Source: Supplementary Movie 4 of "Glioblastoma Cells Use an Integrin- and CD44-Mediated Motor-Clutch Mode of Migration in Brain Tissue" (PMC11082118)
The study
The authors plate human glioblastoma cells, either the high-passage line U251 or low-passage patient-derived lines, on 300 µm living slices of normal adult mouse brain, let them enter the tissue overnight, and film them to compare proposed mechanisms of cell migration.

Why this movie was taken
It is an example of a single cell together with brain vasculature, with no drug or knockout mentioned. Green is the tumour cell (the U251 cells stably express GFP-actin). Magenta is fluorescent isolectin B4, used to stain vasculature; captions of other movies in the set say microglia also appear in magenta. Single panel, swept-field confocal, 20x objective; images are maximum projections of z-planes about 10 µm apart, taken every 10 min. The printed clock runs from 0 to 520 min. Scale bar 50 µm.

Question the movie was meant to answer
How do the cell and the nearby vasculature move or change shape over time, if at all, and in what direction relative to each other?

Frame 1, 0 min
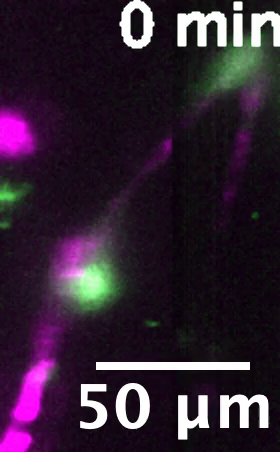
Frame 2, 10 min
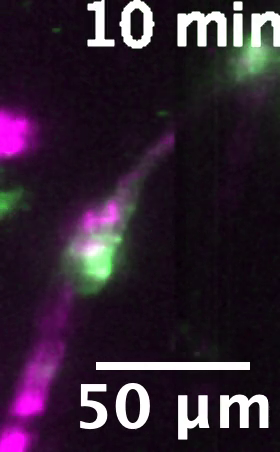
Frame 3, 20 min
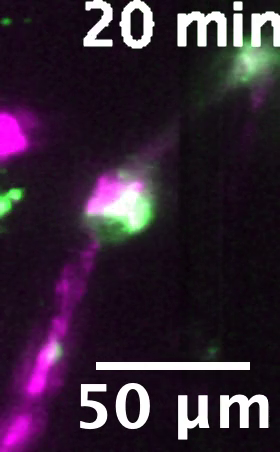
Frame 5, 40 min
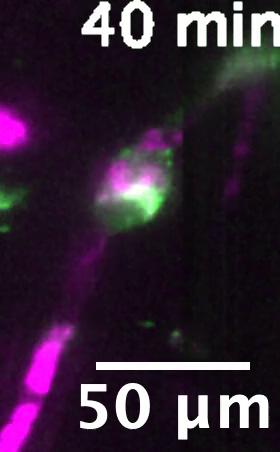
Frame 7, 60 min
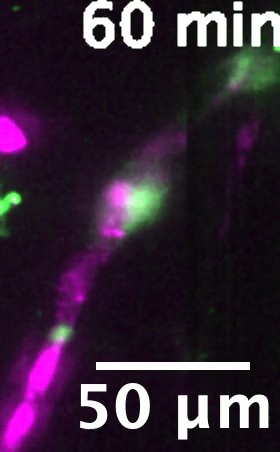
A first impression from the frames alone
The vessel path shortens by roughly a fifth and has not recovered by the end. Seen: the bright segment behind ends clearly closer to the fork, while the fork stays near its starting place. Read by eye from the sheets, the straight-line distance falls from about 125 to about 100 µm. Wall also bunches or folds around the cell at the end. Inference: repeated pull-and-release may ratchet slack wall toward the cell and leave lasting deformation, which differs from the reversible elastic recoil stressed in the notes. Vessel shrinkage in a slice without blood flow, or a bright segment that is itself a moving cell, could give the same result.

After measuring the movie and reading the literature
Vessel path ends shorter after one late pull
In one film of one cell, a bright spot on a brain vessel ends about 20 µm nearer a fork than it began, but 90 minutes before the end it was back to within 1-10 µm of its starting distance, so most of the shortening is one late move whose recovery was never filmed.

Three tests the claim needs cannot be run here: watching the vessel after the last pull, removing the cell's force, and measuring true length between two fixed wall points. What follows rests on one cell in one movie.

A glioma cell sits on a vessel between a bright isolectin-stained segment behind it and a fork ahead. The first reader saw the segment end nearer the fork and suggested ratcheted shortening.

The endpoints are right. The film is drift-corrected, and the distance from segment to a fixed fork point falls from about 123 to 100 µm. The time course does not support a ratchet. After excursions to 109-117 µm, the distance is back at 121 µm by 420-430 min. By six definitions it is then 1-10 µm short of the early value, mostly under 7, against frame-to-frame scatter of about 2 µm. Far points between excursions do not step down. By contrast, 20-22 µm is lost in one run from 430 to 520 min, while the cell advances 36 µm and the visible fork ends where it was at 430 min. A green bead behind the cell moves about 28 µm and the strand farther back follows. The movie stops before any release, so 'not recovered' is true only because there was no time to recover. A small lasting residue is not excluded.

Several results count against my own reading. Cell and segment positions correlate weakly over the whole film (r=0.44 in level, 0.17 in change). In Movie 3 the isolectin body shifts about 38 µm toward the cell, rounds up and does not return. The segment itself begins as two bodies that fuse and round, so it may be a microglial cell or pericyte. The fork is hidden early and invisible from about 180 to 300 min. In Movie 5 one tracked strand with no visible tumour-cell contact has an end that wanders over 36 µm, though with different timing.

The source paper already shows most of this late move in Fig. 1E and 1I, reports deformations of 20-40 µm, and says snap-back 'was not always observed'. The nearest earlier work, in the same cell line and slices, measured front pulling and rear relaxation at similar speeds. Irreversible remodelling by traction is known in gels.

Seen: shortening at the end, an earlier near-complete return, and coordinated late motion. Untested: who supplies the force, and permanence. What is left as new is a single example of the rear strand moving forward with the cell.

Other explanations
(a) Ratcheted, lasting shortening (about 10%, only as a small part). For: residue 1-10 µm before the last move; folded wall; no return in Movie 3. Against: far points do not step down; about 20 of 23 µm arises in one unfinished move. Not excluded.
(b) The bright segment is an isolectin-positive cell (microglia or pericyte) moving or rounding (about 17%; probably contributes to shape). For: two elongated bodies become one round one; similar round bodies in Movies 2 and 5; microglia named in captions for Movies 5-6. Against: in the final run material on both sides of it moves too, though thin beads could be its own processes. No marker separates these.
(c) Slice relaxation, focus or projection (about 10%). For: in Movie 5, 1 strand tracked, with no visible tumour-cell contact, has an end that moves over a 36 µm range and ends at -1 µm. Against: timing differs (r=0.08). Focus change or out-of-plane contact could itself cause that wandering.
(d) Shrinkage without flow (about 3%): expected to be gradual and not reverse by 430 min.

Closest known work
PMC6818150 (opened, passages), nearest: U251 cells in mouse brain slices; 6 of 8 pull vessels at the leading edge at 4.2 ± 0.8 nm/s with relaxation at the trailing edge at 3.8 ± 0.6 nm/s. Same pulling and comparable speed; here, in 1 event, the trailing strand moves with the cell for 90 min.
PMC11082118 (source, opened): same cell; incomplete snap-back stated.
PMC6472805 (opened, passages): cell traction irreversibly remodels collagen and fibrin gels, shown by decellularisation. Same idea; gels, and with the force-removal test missing here.
Left as new: only the trailing drag, n=1.

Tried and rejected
Template match of Movie 4 into Movie 5: no consistent place. Common slice motion: Movie 5 strand end versus Movie 4 body r=0.08 level, 0.15 change. Movie 5 chord length discarded because the upper end jumped between fragments. Automatic green-bead tracking locked onto the cell before 460 min; early positions read by eye. Rear beads could not be identified well enough for a rate. Size tracking in Movie 1 mostly locked onto unrelated bodies and is not used. An earlier draft gave the residue as 2-5 µm; six definitions widen it to about 1-10 µm. Six searches gave no report of a tumour cell ratcheting a vessel.

